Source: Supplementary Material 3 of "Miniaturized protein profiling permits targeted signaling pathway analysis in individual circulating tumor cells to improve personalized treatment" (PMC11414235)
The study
The authors build a workflow to measure proteins and their phosphorylation in single human breast cancer cells (MCF-7, MDA-MB-231) and patients' circulating tumour cells. A CellCelector micromanipulator picks one cell with about 20 nL DPBS into a glass capillary holding 20 nL of a 1:1 mix of lysis buffer CLB1 and print buffer CSBL1. The 40 nL is released into a circled hydrophilic area of a Micropick 48 slide, mixed, then printed on a chip.

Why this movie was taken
Probably to follow one cell under the microscope after release on the slide. It appears to be a camera recording of a monitor, so framing and zoom change. The view is greyscale, with a green crosshair probably added by the software. Cell type and channel are not stated; in related tests MCF-7 cells carried CellTracker Green (cytoplasm) and Hoechst (nucleus). No time stamp or scale bar is visible in the supplied frames.

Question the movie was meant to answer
What, if anything, happens to the cell's appearance over time in this buffer mixture?

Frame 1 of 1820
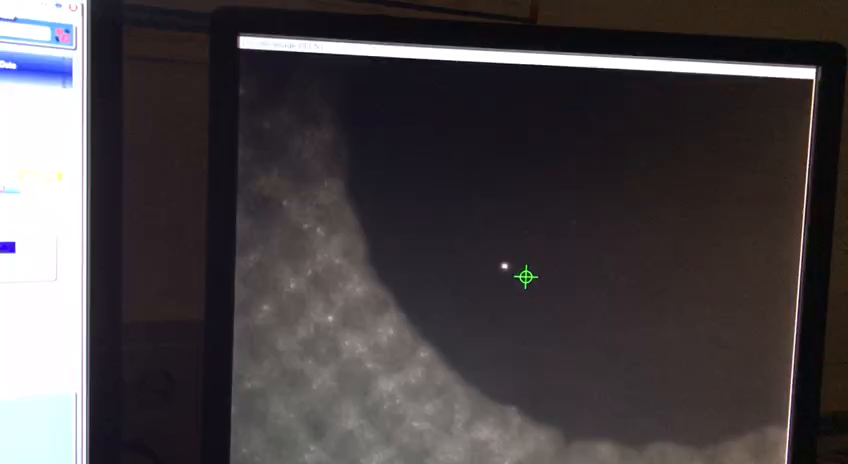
The system is probably one human breast cancer cell placed in a nanolitre droplet of lysis and print buffer. An intact cell holds its proteins and their phosphorylation states behind a lipid plasma membrane, with the DNA enclosed in the nucleus. Lysis buffers generally work by dissolving or permeabilising that membrane, so soluble cytoplasmic proteins escape while chromatin can stay behind longer. Here CLB1 makes up only about a quarter of the final 40 nL if mixing is complete, so the experiment asks whether this weakened mixture still opens the cell. A cell of a few picolitres would dilute its contents roughly ten-thousandfold, so released dye should fade into the background.

At this moment the cell is probably the single compact bright spot in the dark, smooth-edged hydrophilic area, bounded by the brighter, textured surround of the slide. Its signal is still concentrated, with no visible halo, so there is no sign yet that its contents have dispersed. That fits a cell retaining its cytoplasmic dye, but a Hoechst-stained nucleus inside an already leaky cell could look the same, since the channel is unknown and the spot is too small to resolve a membrane. The cell may also have met the buffer earlier, in the capillary, so this frame need not mark the start of lysis.

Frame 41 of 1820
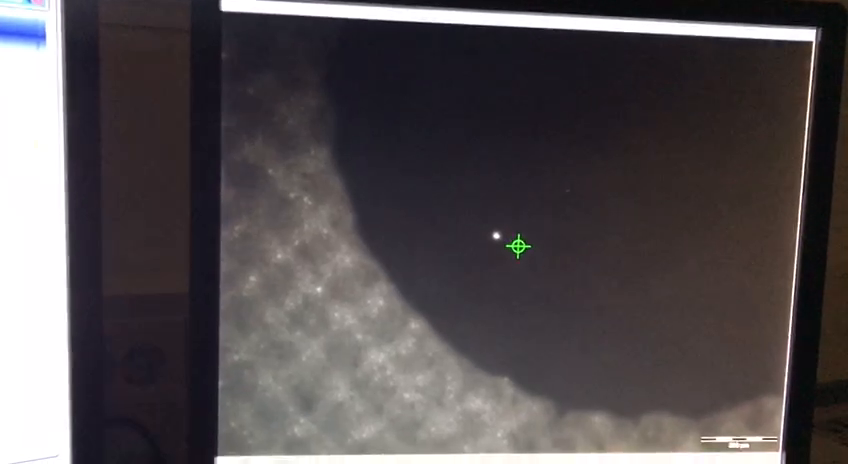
The cell appears to be holding its contents. Its signal stays one compact spot with no halo, tail or obvious dimming, and it keeps the same place relative to the edge of the hydrophilic area, so the apparent shift is only the camera moving. Forty frames is probably a second or two at ordinary video rates. A small dye freed through a broken membrane would need only about a second to spread a cell's width or more, so sudden rupture in this interval is unlikely. Slow leakage, or dye bound to proteins or DNA, could still go unnoticed. The lack of drift suggests that the cell has settled on the glass or that flow in the drop is weak.

A scale bar has now come into view. The spot is about a tenth of its length, and if the blurred label reads 200 µm, that is roughly 20 µm, plausible for a whole rounded breast cancer cell, although glare may enlarge it.

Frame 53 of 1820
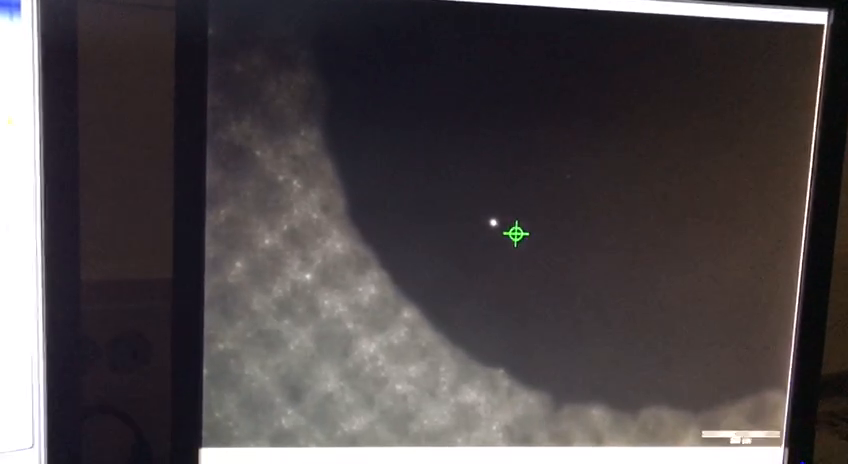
The cell did not visibly change: its signal is still one compact spot with no halo, tail or loss of brightness beyond small camera flicker. Twelve frames are probably under half a second, so this adds little evidence against slow leakage. It mainly shows that no abrupt release of dye is under way, either because the plasma membrane is still closed or because the remaining dye is held on proteins or DNA.

The cell also keeps its spacing from the edge of the dark area, once the camera's slight change in framing and zoom is allowed for, which fits a cell that has settled on the slide. A faint speck elsewhere in the dark area says nothing about flow: in the study's other recordings it sits at the same place relative to the crosshair although the sample differs, so it belongs to the imaging system and not to the drop. If the drop is still, lysis components would reach the membrane mainly by diffusion, unless mixing was already complete.

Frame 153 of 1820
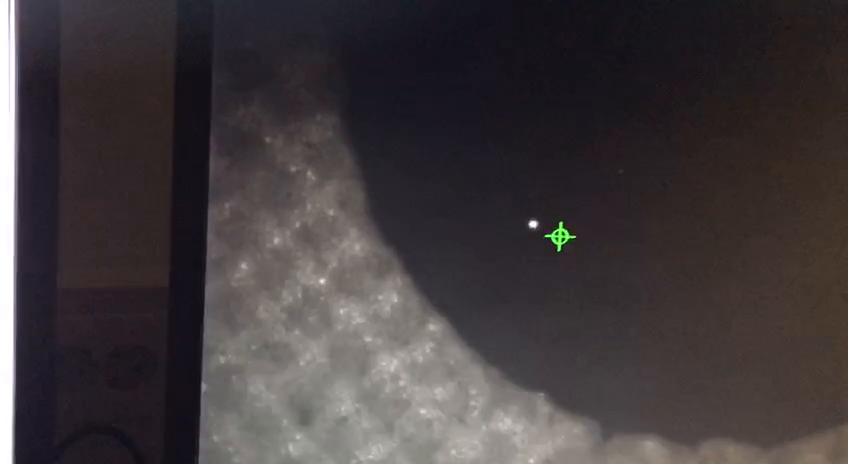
The cell still holds its signal as one compact spot, with no halo, tail or sustained dimming. It looks larger at the end only because the camera moves closer: its distances to the faint speck and to the edge of the hydrophilic area grow by about the same factor, so there is no measurable swelling or drift.

The longer wait tightens the limits on lysis. A hundred frames are probably three to four seconds at ordinary video rates, enough for even soluble proteins to begin leaving a cell with a widely opened membrane. If the signal is CellTracker Green, which in other work becomes attached to thiols on glutathione and proteins, wholesale loss of cytoplasm should probably have dimmed the spot. The plasma membrane may therefore still be largely closed, or have only small pores. Hoechst on chromatin could instead stay bright in an already opened cell, so persistence alone does not prove the membrane is intact.

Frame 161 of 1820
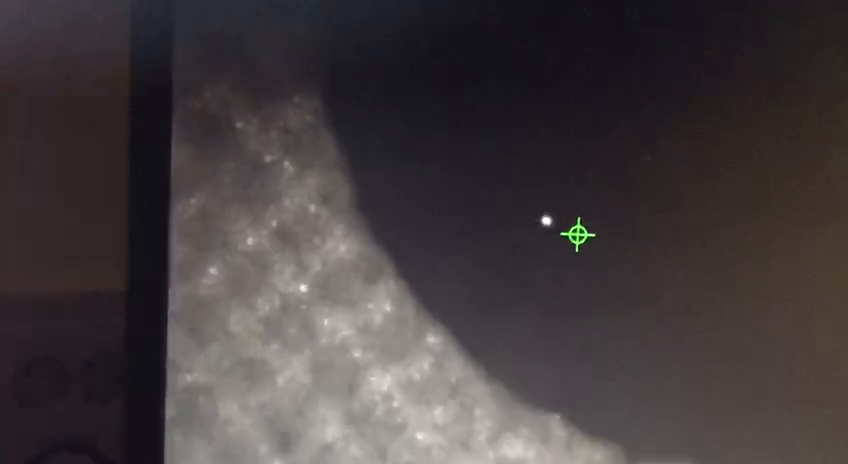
The cell did not visibly change. Its signal is still one compact spot without a halo or tail, and its distances to the faint speck and to landmarks in the textured slide surround all grow by about 15%, as expected from the camera moving closer. The cell is therefore neither drifting nor measurably swelling. Eight frames, probably about a third of a second, can exclude only an abrupt burst with wide dispersal of the label, not gradual loss through small membrane pores.

One earlier inference needs softening: the centre of the spot looks close to saturated on the recorded monitor, so a moderate loss of cytoplasmic dye could pass without visible dimming. The plasma membrane may still be mostly closed, but partial leakage, or an opened cell keeping Hoechst on its chromatin, would fit equally well.

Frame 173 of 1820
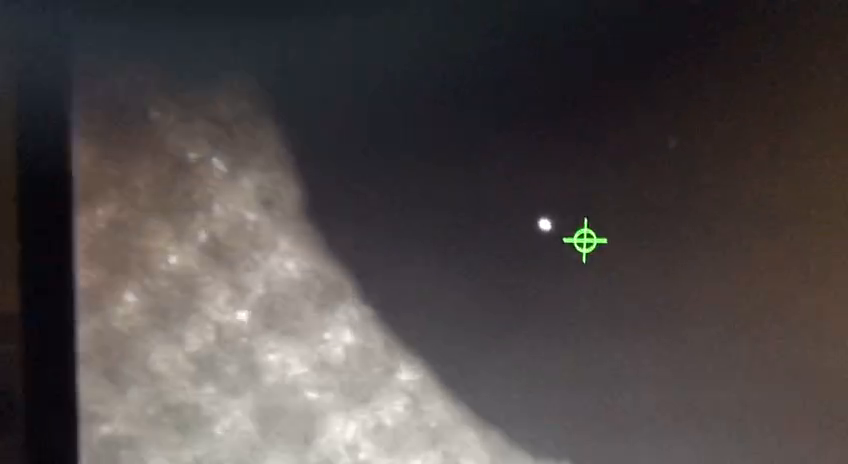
The cell did not visibly change: its label stays in one compact spot, without a halo, tail or fading. The spot, the cell's distances to the faint speck and to the textured surround, and the crosshair itself all enlarge by roughly a quarter, as expected if the camera is only moving closer to the monitor. The cell is therefore still stationary, with no resolvable swelling or collapse.

Twelve frames, probably under half a second, again argue only against sudden, wide dispersal of the label. The limit on swelling is also loose. An error of about a tenth in the diameter of so small and glaring a spot would hide roughly a one-third change in volume, so water could be entering through a slightly permeabilised membrane unnoticed. A largely closed membrane, slow leakage, or an opened cell with Hoechst held on its chromatin all remain possible.

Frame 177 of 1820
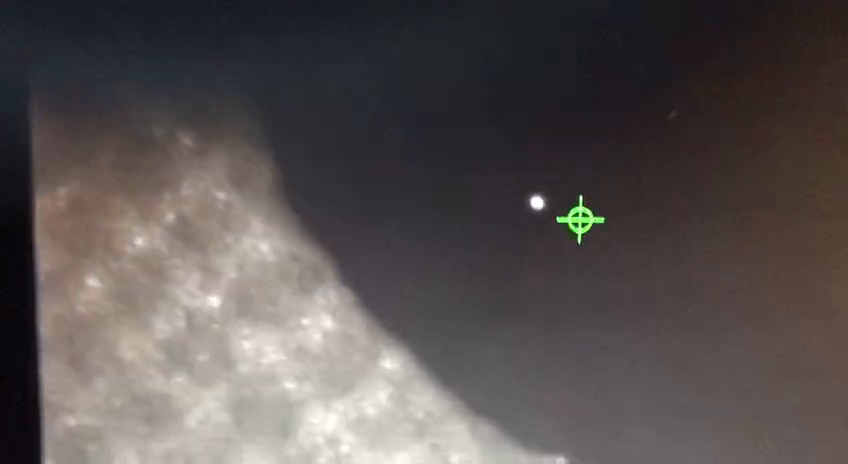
The cell did not visibly change. Its label stays in one compact, round spot with no halo, tail or dimming, and its distances to the faint speck and to the crosshair both grow by about 7%, roughly the same factor as the crosshair itself. The camera's approach therefore explains the apparent enlargement, and the cell is neither drifting nor measurably swelling. The slightly cleaner outline comes and goes with camera blur, so it should not be read as the cell rounding up.

Four frames probably last less than a fifth of a second, in which even freely diffusing small dye would travel only about a cell radius. This interval therefore cannot separate a closed plasma membrane from slow leakage, or from an opened cell whose label is held on chromatin; it shows only that no obvious burst is under way.

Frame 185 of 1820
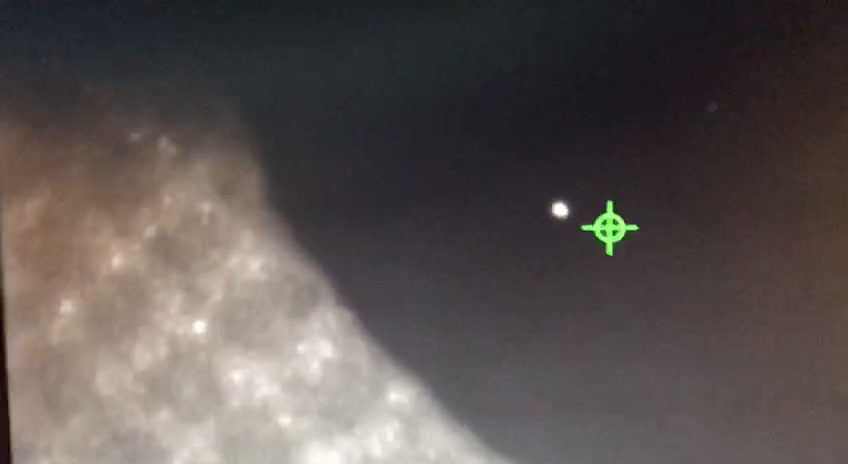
The cell did not visibly change, and its label still sits in one compact spot without a halo, tail or sustained dimming. Its distances to the faint speck, the textured surround and the crosshair all grow by about 12 to 14%, close to the enlargement of the crosshair itself. The camera's approach therefore accounts for the larger spot, and the cell is neither drifting nor measurably swelling. Its slightly less regular outline is within camera blur and is not evidence of blebbing.

Eight frames, probably about a third of a second, again exclude only an abrupt burst. The faint speck nearly vanishes here as the recording softens, so a thin cloud of dye leaking around the cell could also be missed. The absence of a halo is thus weaker evidence for a closed plasma membrane than earlier notes suggested, and slow leakage or an opened cell with label held on chromatin remains possible.

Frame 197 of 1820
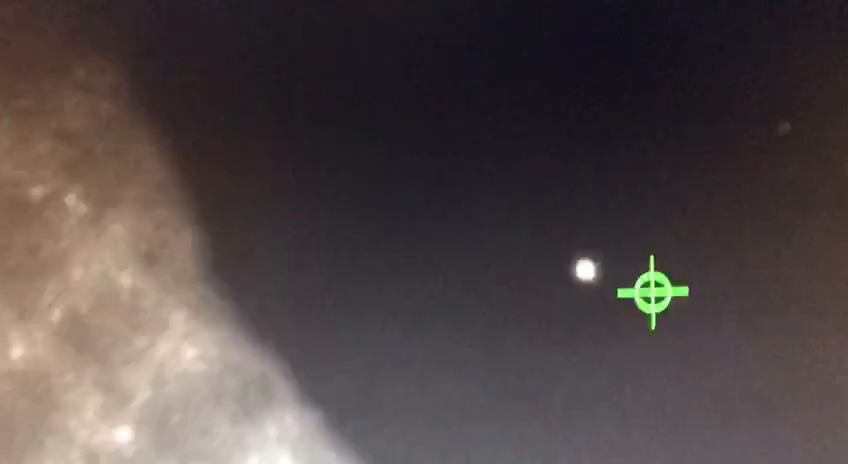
The cell did not visibly change. Its label remains in one compact, bright spot without a tail, spreading cloud or dimming. Its distances to the faint speck, the textured surround and the crosshair all grow by about 30%, close to the enlargement of the crosshair and of the spot itself. The camera's approach explains the larger spot, so the cell is neither drifting nor measurably swelling. The narrow soft fringe now around it is no wider than the blur at other edges, so it is not evidence of leaking dye.

The speck, nearly lost in the previous note, is discernible again, so a cloud of similar brightness extending well beyond the cell should now be detectable, and none is seen. That slightly strengthens the case against a large, recent release of label, but dye already diluted into the drop would be invisible. A largely closed plasma membrane, slow leakage, or a permeabilised cell with label held on chromatin or fixed proteins all remain possible.

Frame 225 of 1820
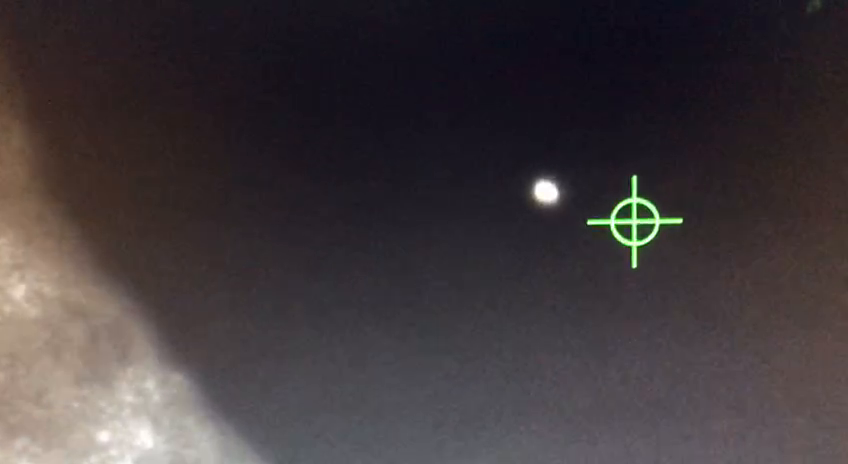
The cell shows no visible release of its contents. Its label stays in one compact bright spot without a tail or spreading cloud, and its distances to the faint speck and the crosshair both grow by about a third, matching the camera's approach, so the cell has not drifted.

The spot itself enlarges somewhat less than that, but the recording also sharpens, so lost blur explains this better than shrinkage. It also means blur inflated the earlier apparent size, and the roughly 20 µm estimate is best treated as an upper guide.

Twenty-eight frames are probably about a second, long enough for free small dye to spread beyond a cell's width. With the sharper view, the missing cloud argues somewhat more strongly against a large new burst through the plasma membrane. Slow leakage remains possible, as does an already opened cell with label bound to chromatin or retained protein, and the near-saturated centre could hide partial loss.

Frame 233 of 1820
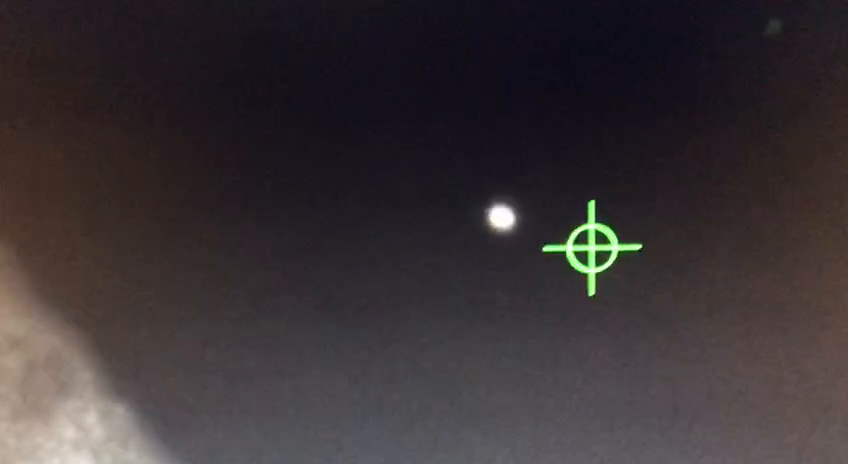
The cell did not visibly change. Its label stays in one compact bright spot, with no tail, spreading cloud or dimming. The camera has almost stopped approaching, so this is a more direct comparison than most earlier ones: the cell's distances to the faint speck and the crosshair grow by only about 1 to 2%, and the cell is not drifting measurably. The spot looks slightly broader and softer, but the crosshair lines thicken too as the framing shifts, so blur explains this better than swelling or a fringe of escaping dye.

Eight frames are probably about a third of a second, in which free small dye could travel roughly a cell's width but soluble proteins much less. The cell is therefore showing no abrupt burst, while slow protein loss through small membrane pores would not be expected to show yet. A largely closed plasma membrane and an already opened cell with retained label both remain possible.

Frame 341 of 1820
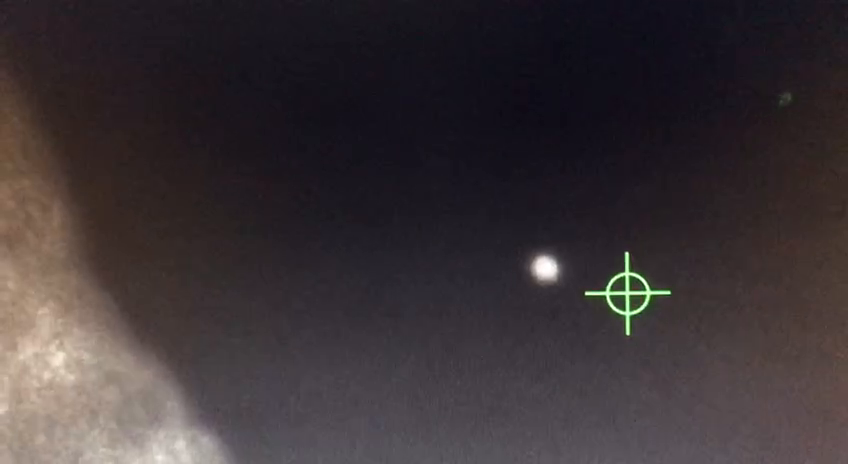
The cell still holds most of its label in one compact spot, but its edge may be starting to change. The camera pulls back, so the cell's distances to the faint speck and the crosshair shrink by about 10%, while the spot shrinks by only about half as much. The cell has not drifted, but its label looks slightly broader, with a softer margin and a less brilliant centre toward the end. The crosshair sharpens meanwhile, so camera blur explains this less well than before.

This could be an early sign of slight swelling, as water enters through a permeabilised membrane, or of label beginning to leave the cell. The difference is only a pixel or two, however, and a small microscope focus change or screen glare could produce it. Over probably about four seconds there is no burst or spreading cloud, so any loss is gradual or partial. Whether the softening persists will decide whether it is real.

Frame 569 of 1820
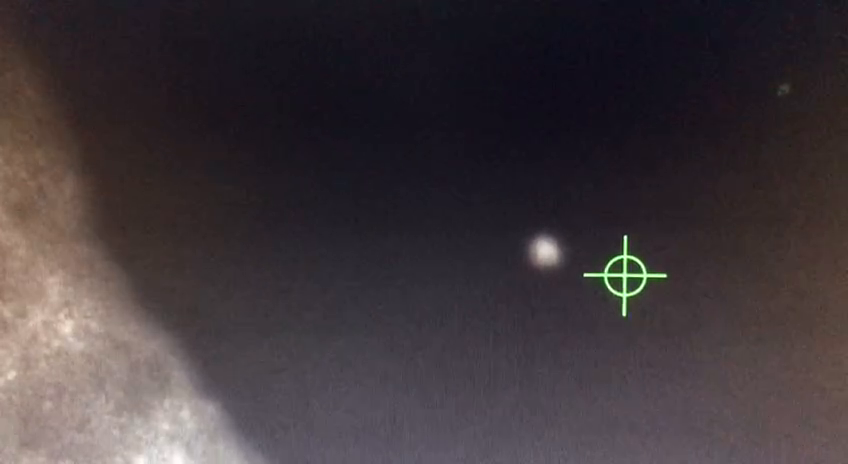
The cell is now probably opening gradually, as the softening suspected in the last note persists and grows. Its label loses its brilliant core in small steps, the peak above background falling by about a quarter, and the spot becomes about 14% wider relative to fixed landmarks. The light summed over the spot falls by less than a tenth, although the near-saturated start could hide more, so spreading of the label explains most of the dimming so far.

The fine texture of the slide surround stays as bright and as sharp, whereas blur sufficient to widen the cell this much would have smoothed it. An exposure change or a focus shift of the whole microscope is therefore unlikely. The cell itself could still be lifting out of the focal plane, which would broaden and dim it in the same way.

The likely process is permeabilisation by the lysis buffer, with water entering and the cell or its nucleus loosening. In HeLa cells loaded with calcein, a detergent buffer completed lysis in about 12 s (PMC3279217), so a gradual change over probably eight to nine seconds is plausible. Photobleaching could add to the dimming but would not widen the spot.

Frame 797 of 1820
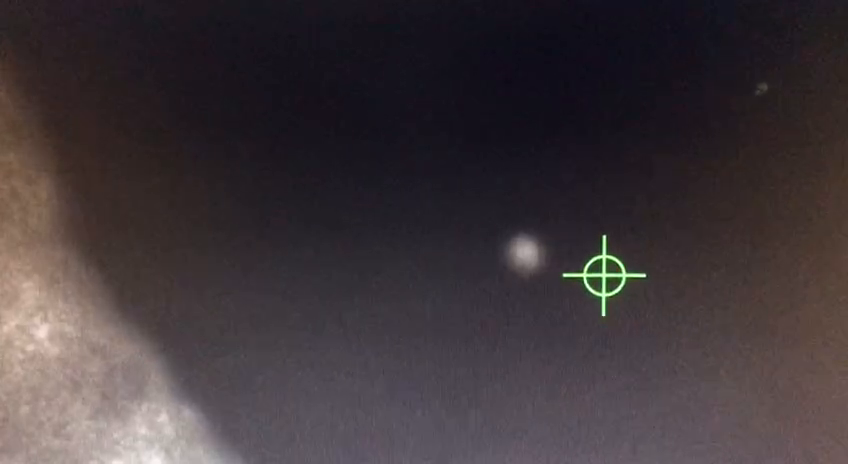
The cell is probably continuing to loosen and open. Its label keeps fading from a pale core to an even grey, while the spot becomes broader and fuzzier in small steps. The crosshair is the same size at both ends, so the widening, about 12 to 14% in diameter, is not due to camera zoom. If it is real swelling, it means nearly half as much volume again, as expected if water enters through a failing membrane and the contents expand.

The peak falls by nearly a third, but the light summed over the spot falls by less than a tenth. Spreading of the label thus accounts for most of the fading, and escape of protein is not shown; no cloud or tail appears, and escaped dye would dilute below detection. The cell has not drifted measurably on the slide.

The slide surround keeps about nine tenths of its fine contrast, far more than it would if the whole microscope had lost focus enough to widen the cell this way. The surround may lie at another height, however, and the cell alone could be rising. Over probably eight to nine seconds, the change remains gradual and incomplete.

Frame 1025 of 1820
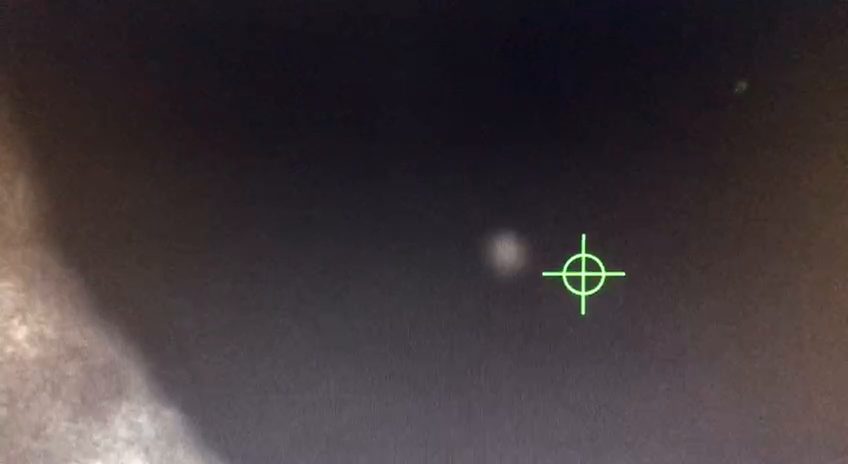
The cell is probably still expanding into a looser remnant that stays in place. Its label fades in small steps over probably eight to nine seconds, from pale grey to a dimmer patch with a more diffuse margin, with no sudden drop. The slide surround does not fade comparably and keeps its fine texture.

The patch broadens by about another 12%, while the crosshair is unchanged. Its peak falls by about 30%, but the light summed over it by only about 12%, so the label is being spread more than it is being lost. A modest net loss, through leakage or photobleaching, would explain the rest, although the monitor recording is not a linear measure of brightness. A cell slowly rising out of the focal plane would also spread its light in this way.

The remnant is not being carried away over the slide. Slow expansion without dispersal suggests material that holds together, such as swelling chromatin or partly extracted cytoplasm. In other work, isolated nuclei in low-salt EDTA swelled two- to fivefold in area (PMC8933507), so a nucleus can expand greatly, but the channel and the buffer's effect on chromatin are not known here.

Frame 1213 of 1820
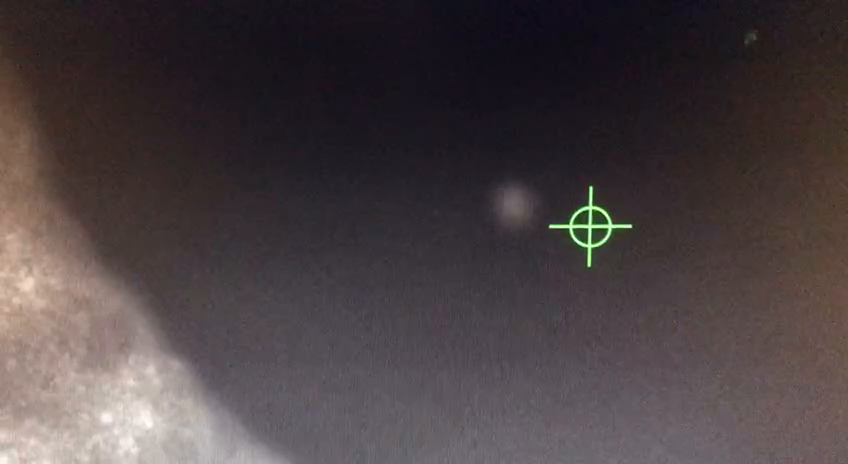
The cell's remnant is probably still expanding slowly while losing some label. It fades in small, fairly steady steps from pale grey to a dim patch with little core left, while the slide surround does not darken comparably and keeps its fine texture. The remnant stays put on the slide and becomes about 7 to 8% wider. Its peak falls by over a quarter and the light summed over it by about 15%, so roughly half of the fading is spreading and half looks like net loss.

The pace is informative. The change has now run for probably about half a minute, whereas a free protein such as GFP is estimated to diffuse 10 µm in about 0.6 s (PMC5764185). Freely dissolved protein is therefore not what is seen spreading. Something slower sets the rate, such as loosening of chromatin, or detergent dissolving bound material bit by bit.

Photobleaching could account for the net loss, since it would also be smooth and stationary, but not for the widening. The cell rising out of the focal plane could account for the widening. No spreading cloud is seen, but none need be visible after dilution in the drop.

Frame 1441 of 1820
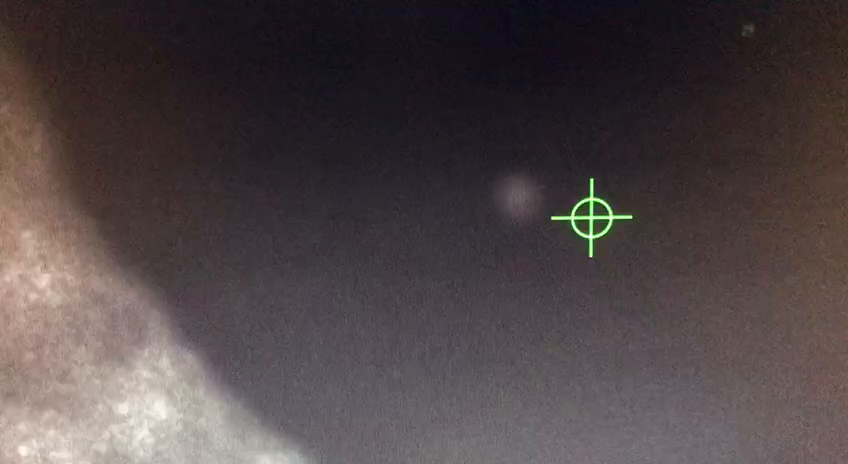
The cell's remnant probably keeps loosening, now more slowly. Its label falls in small steps from a dim patch with a trace of core to a flatter patch, with no burst or spreading cloud. The textured slide surround stays about as bright and keeps its texture, so exposure and whole-microscope focus are unlikely causes.

The remnant becomes about 10% wider and its peak falls by about 20%, while the light summed over it falls only by about 6%. Spreading therefore explains most of this interval's fading, and there is little sign of further net loss. The remnant stays put on the slide. A cohesive scaffold that swells without coming apart, such as chromatin, would behave like this. In another study, mild Triton X-100 removed a cytoplasmic dye but left Hoechst-stained nuclei unchanged, whereas SDS made the nuclei gradually vanish (PMC10120145), so the outcome depends on the detergent. A cell drifting upward out of the focal plane remains the main rival. If extraction is real, it is still incomplete, and the later mixing step may help to disperse what remains.

